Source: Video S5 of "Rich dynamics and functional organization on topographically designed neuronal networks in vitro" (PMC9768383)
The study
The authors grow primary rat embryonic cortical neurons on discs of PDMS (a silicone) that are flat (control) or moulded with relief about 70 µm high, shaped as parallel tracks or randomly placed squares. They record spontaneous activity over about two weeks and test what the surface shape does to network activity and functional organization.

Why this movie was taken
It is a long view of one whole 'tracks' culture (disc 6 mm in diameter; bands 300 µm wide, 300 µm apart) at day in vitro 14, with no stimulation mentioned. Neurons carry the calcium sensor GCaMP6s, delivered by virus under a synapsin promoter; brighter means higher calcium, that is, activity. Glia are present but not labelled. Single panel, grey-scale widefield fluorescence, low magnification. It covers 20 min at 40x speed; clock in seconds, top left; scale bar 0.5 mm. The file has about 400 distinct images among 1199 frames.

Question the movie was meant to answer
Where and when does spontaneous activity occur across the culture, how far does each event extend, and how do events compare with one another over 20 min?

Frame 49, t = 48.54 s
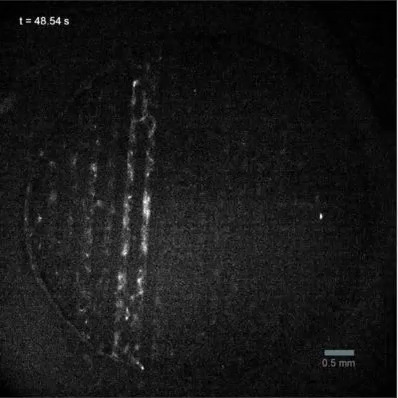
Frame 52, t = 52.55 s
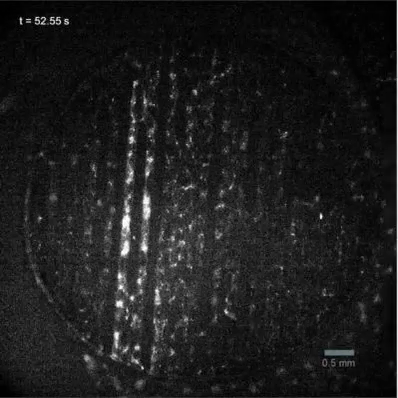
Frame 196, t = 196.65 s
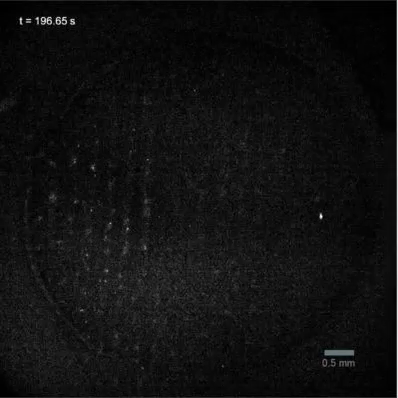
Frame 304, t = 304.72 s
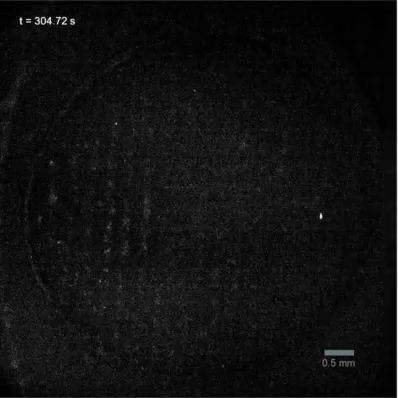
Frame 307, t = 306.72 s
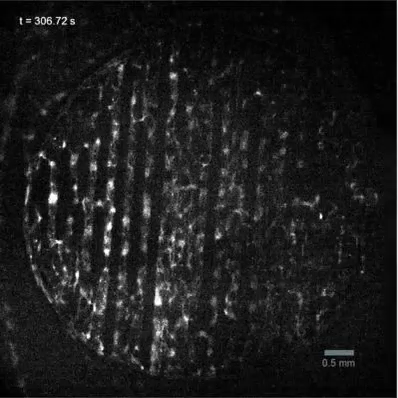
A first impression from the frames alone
A stable, straight functional border that stops some bursts and passes others, in both directions. Seen: leading-side bursts end at the same line at 48.54 s (crossed about 2 s later), 68.56, 204.65 and 1129.30 s (crossed 2 s later). Per the notes they also end there at 230, 290, 344, 496 and 879 s. Other bursts cross it (306.72, 558.90, 985.20 s), and at 1165-1167 s activity went from the border row into the pair. Rest time does not predict crossing: it happened after both short and long pauses. Inference: few crossing axons, or local inhibition, make transmission probabilistic. This is the main structure limiting event extent. One disc cannot show that the relief causes it, because there are many similar walls and only this one is so strong.

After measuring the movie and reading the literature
Two groove lines stop bursts only sometimes
In one neuron culture grown on ridges, a line between two neighbouring rows stopped 28 of 69 bursts seen in the row pair beside it while 41 of 69 were shared across it, and a second line two rows away was as weak; why these lines are weak is not settled.

Not tested, and needed for any cause: axon staining, stimulation and GABA-A block on this disc, and other tracks discs. Everything below is one disc and one recording.

The culture is a set of neuron rows on ridges separated by dark grooves; Fig. 1B marks such strips as relief bottoms. The first reader saw one groove that sometimes stops a burst and sometimes passes it. The pixels confirm this. With row traces that ignore haze, the pair left of the groove fires 69 times. Activity beyond the groove joins in 41 of 69, more than in any of 2,000 shifted controls (maximum 30), and fails in 28 of 69. In failures the row beyond stays near baseline. All the listed stops and crossings were found, including one running right to left at 1164-1166 s. The line stays in place, but stops fell from 18 of 35 to 10 of 34.

Passage in both directions rests on few events: 8 pair-first and 4 border-first; 29 of 41 cannot be ordered at 2-s sampling. The claim that only this groove is so strong fails. The groove two rows to the left couples its sides as weakly (0.54 against 0.57; 11 of 14 gaps reach 0.80 or more). The row pair is an island between two leaky borders.

Weak coupling across the groove is the simplest account. Whether it comes from few crossing axons is open. Gaps with fewer active strands were less coupled in 12 of 12 activity-based settings, but in 0 of 6 settings on the quiet image, and the trend was not significant without the two weakest gaps. Since strands are seen through activity, the measure is partly circular. Rest time does not clearly predict crossing. Crossed bursts end up larger in the pair but do not start larger in the nine cases with known order, so strength gating stays possible. Inhibition is untested. One event in the faster movie of the same disc takes about 2 s to pass, and a second timing method did not recover it.

The paper already maps a sharp module edge at about this place, with a left-only burst beside it (Fig. S3). Chance transmission between cultured modules was measured in 2016 (PMC4841573). What remains new is narrow: the counts per groove, and the second border. This is a real but mostly expected feature, a new case of a known kind.

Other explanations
1. Local inhibition at the line (about 25%, may coexist): untested here. In PMC4841573 blocking inhibition made transmission between modules reliable.

2. Near-independent oscillators meeting by chance (about 5% as the full account): 41 shared against null max 30, and 29 same-image against null max 12, argue against. Individual 2-4 s 'crossings' can still be chance.

3. Refractory state or burst strength. Time since last border burst: median 26 s crossed, 18 s stopped, p=0.16; since last pair burst: 18 vs 16 s, p=0.61. This agrees with the reader's remark on rest, but power is modest (36 vs 28). Crossed events are larger in the pair (0.56 vs 0.34, p=0.002), which favours strength gating; the 9 strictly pair-first events do not start larger (0.31 vs 0.34), so feedback after crossing is equally possible. Strength gating is not excluded.

4. One-way gate: 4 of 45 border events lack the pair, while 28 of 69 pair events lack the border. Rate difference and 29 unordered events leave this open.

5. Optics or display (below 3%): the same rows light in other events; Video S3 shows the same line.

6. Relief as such causes it: not shown. All gaps share the relief, and 11 of 14 have correlation 0.80 or more.

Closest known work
PMC9768383 (source, opened): same disc, module edge and left-only burst already shown in Fig. S3.

PMC4841573 (opened at passages), nearest outside work: Shein-Idelson 2016, linked clusters of rat cortical neurons. Same: bursts confined or passed, both directions, asymmetry, delays. Differs: strength-dependent transmission shown over many pairs, mean delays up to 200 ms, point clusters rather than a millimetres-long groove.

Left as new: only the per-groove counts in this disc (28/69 stopped, two weak gaps of 14).

Search hits only, not opened: PMC7488194 (simulated obstacles), PMC12339894 (PDMS protocol).

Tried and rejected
- Uniqueness of the border: rejected, though it has the lowest onset sharing.
- Missing strands as the cause: significant in 12/12 activity-based settings, 0/6 activity-independent ones, lost without the two weakest gaps. Downgraded.
- Rest time: no clear effect.
- Strength: peak differs, starting size does not. Open.
- Far-left co-activity: 68% vs 75%, p=0.59.
- Chance as full account: rejected.
- Direction bias: unresolved for 29 of 41.
- Crossing delay of about 2 s: 1 event. The slope method gave row 146 at 47.4 s and row 165 at 49.4 s, and the main movie shows the pair lit alone at 48.54 s. An absolute-threshold method missed the first pair rise, reported 50.6 s, and missed the pair in the other windows. It is an example, not a rate.

